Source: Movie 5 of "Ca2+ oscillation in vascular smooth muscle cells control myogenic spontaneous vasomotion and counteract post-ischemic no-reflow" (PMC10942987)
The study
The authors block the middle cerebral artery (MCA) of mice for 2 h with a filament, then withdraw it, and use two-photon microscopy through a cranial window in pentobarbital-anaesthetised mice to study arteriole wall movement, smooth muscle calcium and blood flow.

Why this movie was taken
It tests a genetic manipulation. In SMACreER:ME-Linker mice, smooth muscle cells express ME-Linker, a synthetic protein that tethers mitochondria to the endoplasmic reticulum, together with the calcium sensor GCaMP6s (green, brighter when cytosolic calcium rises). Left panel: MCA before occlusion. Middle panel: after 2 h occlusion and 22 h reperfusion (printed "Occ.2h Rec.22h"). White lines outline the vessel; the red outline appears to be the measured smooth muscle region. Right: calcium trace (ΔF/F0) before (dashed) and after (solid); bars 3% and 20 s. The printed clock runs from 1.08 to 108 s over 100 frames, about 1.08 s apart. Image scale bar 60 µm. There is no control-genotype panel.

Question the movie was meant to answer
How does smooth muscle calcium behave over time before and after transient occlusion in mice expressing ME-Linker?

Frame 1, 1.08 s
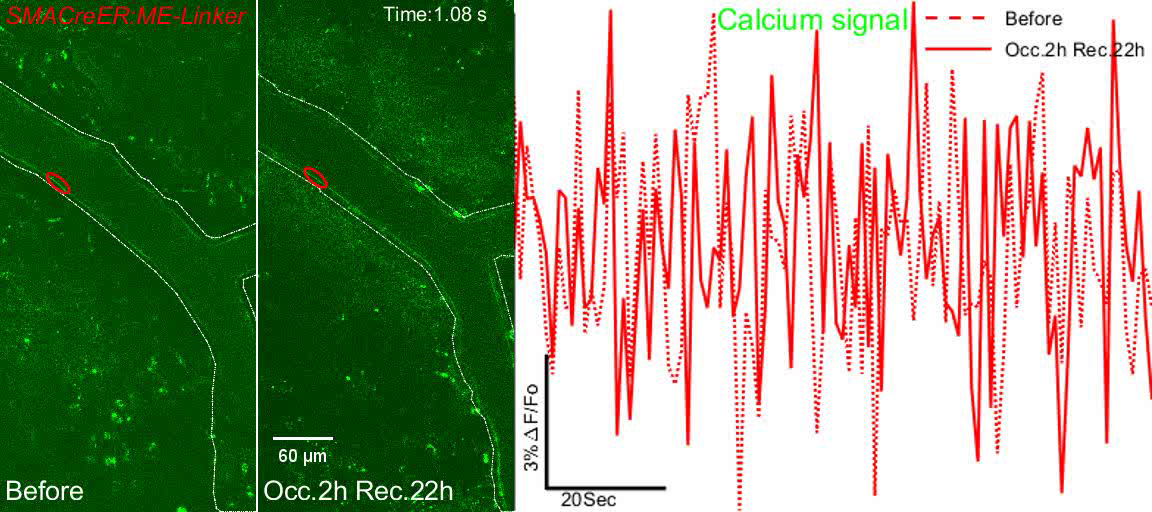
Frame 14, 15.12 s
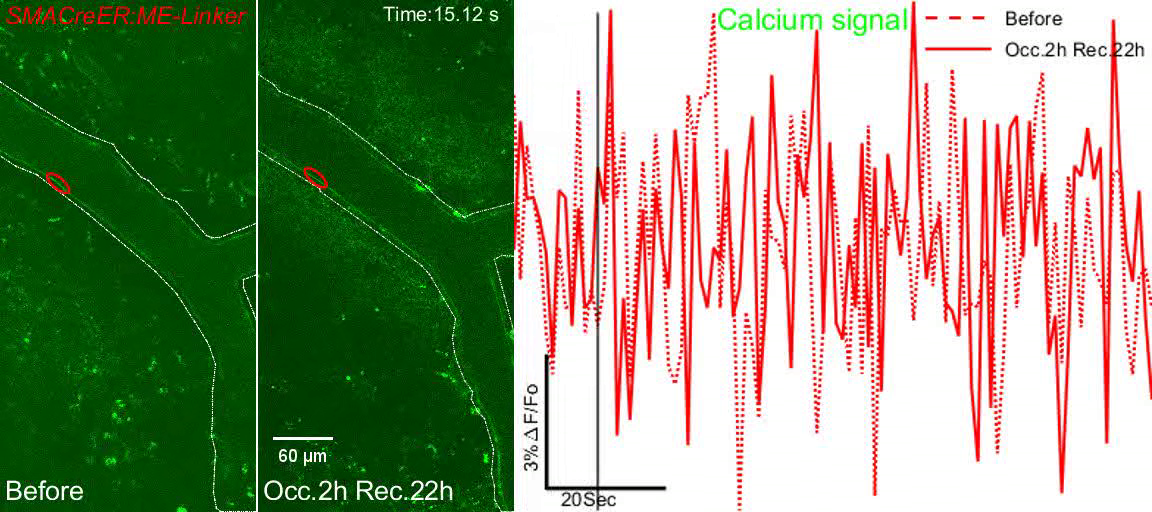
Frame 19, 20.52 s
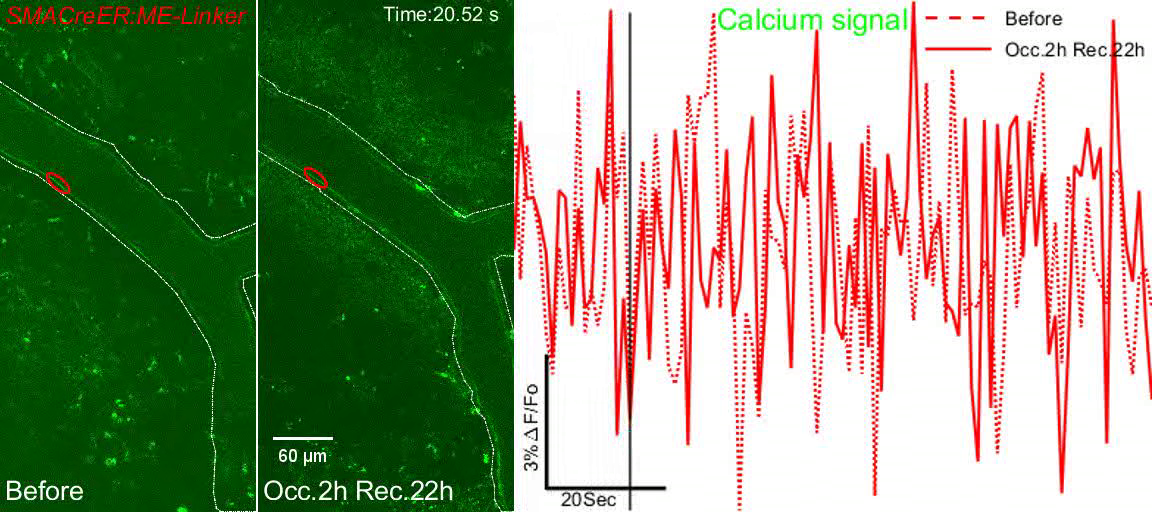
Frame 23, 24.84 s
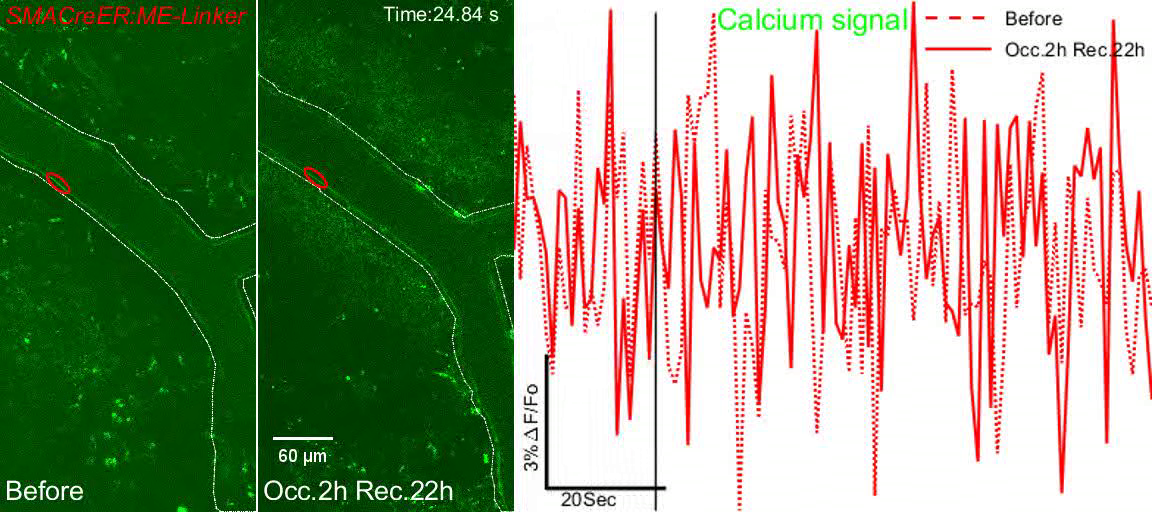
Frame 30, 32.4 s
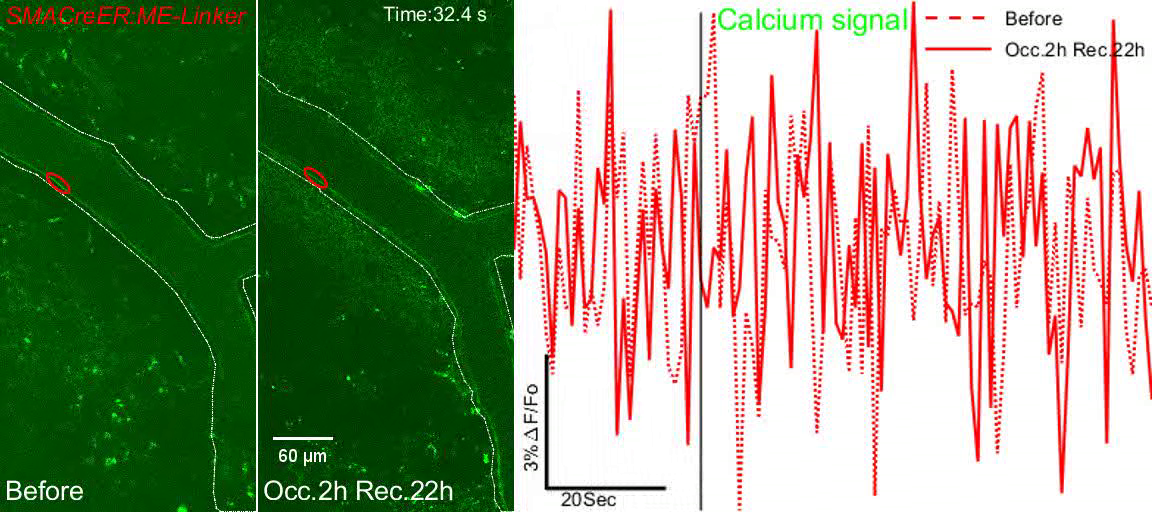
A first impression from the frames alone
Large smooth muscle calcium flashes are already missing before any ischaemia in the ME-Linker mouse. Seen: the pre-occlusion trace stays within about 11% ΔF/F0, dips are as large as peaks, and no wave brightens the wall. According to the notes, the study's linker-free vessel flashes about a dozen times by 8 to 21% before occlusion. Inference: tethering mitochondria to the ER may blunt store cycling at rest by taking up released calcium. The linker would then change normal vasomotion as well as the response to injury. Weak GCaMP6s, a different focal plane or one quiet vessel could give the same result.

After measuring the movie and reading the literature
Missing calcium flashes: one dim, noisy recording
In the single mitochondria-tethered artery shown, the calcium trace before stroke has no large flashes, but the sensor glow there is faint over a bright background, so the recording cannot show that the tether suppresses calcium, and the paper's group data on resting activity point the other way.

Arteriole smooth muscle normally shows brief spontaneous calcium rises. The first reader saw none of the large ones in the ME-Linker artery before ischaemia and proposed that tethered mitochondria absorb released calcium.

What cannot be settled comes first. There is one region in one linker vessel against one in one linker-free vessel. Raw data, detector offset, matched littermates and an evoked rise in this vessel are unavailable, and real flashes were not injected into the pixels.

The observation holds for 1 of 1 region. The trace spans 11.0%, is symmetric (skew -0.04) and has 0 peaks more than 8% above its running baseline. The Movie 3 vessel spans 30%, with skew 0.76 and 17 such peaks.

The proposed cause is not supported. The recordings differ in quality: 69% of displayed wall signal is above background in Movie 3, only 15-25% in Movie 5. The region outlined in Movie 3 reproduces its trace (r = 0.88); that in Movie 5 does not (0.13). With no background subtraction described in the Methods read, fractional changes would be compressed. Modelled dilution plus noise matches the observed trace at 15% contrast, but not well at the region's own 25%, where a larger SD (2.7-3.0 against 2.15%) and upward skew are expected. Measurement limits are therefore likely (about 60%) but undemonstrated; a quiet cell or plane is next (25%).

Some results favour the first reader. Movie 4 linker boxes mostly fluctuate less than control (0.4-1.7 against 1.3-3.2% SD), and the Movie 6 linker vessel moves less at rest than the Movie 2 vessel (about 5 against 12% by eye). These are single fields or vessels. The authors' group data go the other way: linker raises oscillation amplitude and frequency in cultured cells (Fig. 4l-o, 30 or 51 cells), basal calcium (S11d, 2 mice) and resting vasomotion amplitude (S11e, 33 against 38 vessels). Contact coverage on the uninjured side is about 20% in both genotypes (Fig. 5c). Linker-free cells with small amplitudes also exist (Fig. 3i).

The gap is real: Fig. 5h-j gives only before/after ratios, and no absolute in vivo resting calcium amplitude by genotype was found. Inference: with noise-like traces of equal size before and after (SD 2.15 and 2.23%), this movie alone shows neither blunting nor preserved oscillation. That limits one illustration, not the group result.

Resting suppression by the linker: about 10%. The deciding test is background-subtracted imaging of littermates matched for brightness, with a potassium-evoked rise; the authors did the potassium check in Ai96 mice (Fig. 3j-l), and I found none in ME-Linker mice.

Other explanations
(1) A quiet cell, different focal plane, segment or zoom, about 25%. For: Fig. 3i linker-free pre-stroke amplitudes spread about 8 to 65% by eye, and Movie 3 walls vary by site (19-59% range). Not testable with one region per genotype.
(2) Linker blunts resting store cycling, about 10%. For: flashes absent in 1 of 1 vessel; partial failure of the dilution model; fixed boxes in Movie 4 fluctuate less with linker (3 boxes, SD 0.4-1.7%) than control (3 boxes, 1.3-3.2%) (one field each, drift, boxes not the authors' ROIs); resting radius range also smaller in the Movie 6 linker vessel than in Movie 2 (about 5% against 12% by eye); tight contacts raise mitochondrial calcium uptake in HEK293T cells. Against: authors' group data show larger, more frequent oscillations with linker in unstressed cultured cells (Fig. 4l-o, n=30 or 51 cells), higher basal calcium (S11d, N=2 mice, n=50 cells) and larger resting vasomotion (S11e, p=0.018, 33 against 38 vessels); contact coverage is about 20% in both genotypes on the contralateral side (Fig. 5c).
(3) Higher resting calcium lowers fractional change, about 5%. S11d shift is small, about 3.9 to 4.7 by eye; untested.

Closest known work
PMC10942987 (source, opened): same mouse and recording; reports enhancement of resting activity by the linker in culture and of resting wall motion in vivo; leaves absolute in vivo resting calcium amplitude by genotype unplotted in what I read.
PMC5964177 (opened): inducible ER-mitochondria linkers increase mitochondrial calcium uptake in HEK293T cells and affect HT22 survival; different cells, no spontaneous smooth muscle oscillation.
PMC3198985 (opened with a word search; no useful passage).
PMC5300905 (abstract only): synthetic linker, autophagy.
The source's ref. 34 on linker in astrocytes was not found by search.
Left as new: nothing established; only the unanswered question of absolute resting amplitude.

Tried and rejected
Bleaching: no sign. Before and after traces being the same data: r=0.01. First dotted-trace fit followed the solid line, redone. Lag-1 autocorrelation does not discriminate (Movie 5 0.13, Movie 3 0.10). My approximation of the authors' 2-SD rule counts 30 events in Movie 5 and 27 in Movie 3: by that count Movie 5 is not quieter; the authors' code was not run. Correlation along the wall is near zero in both genotypes (Movie 5 -0.29 to -0.02; Movie 3 0.07-0.17), so it does not show absence of waves. My earlier statement that Movie 4 shows no consistent difference was too mild: linker boxes were mostly lower, against the paper's group result, with one field each.

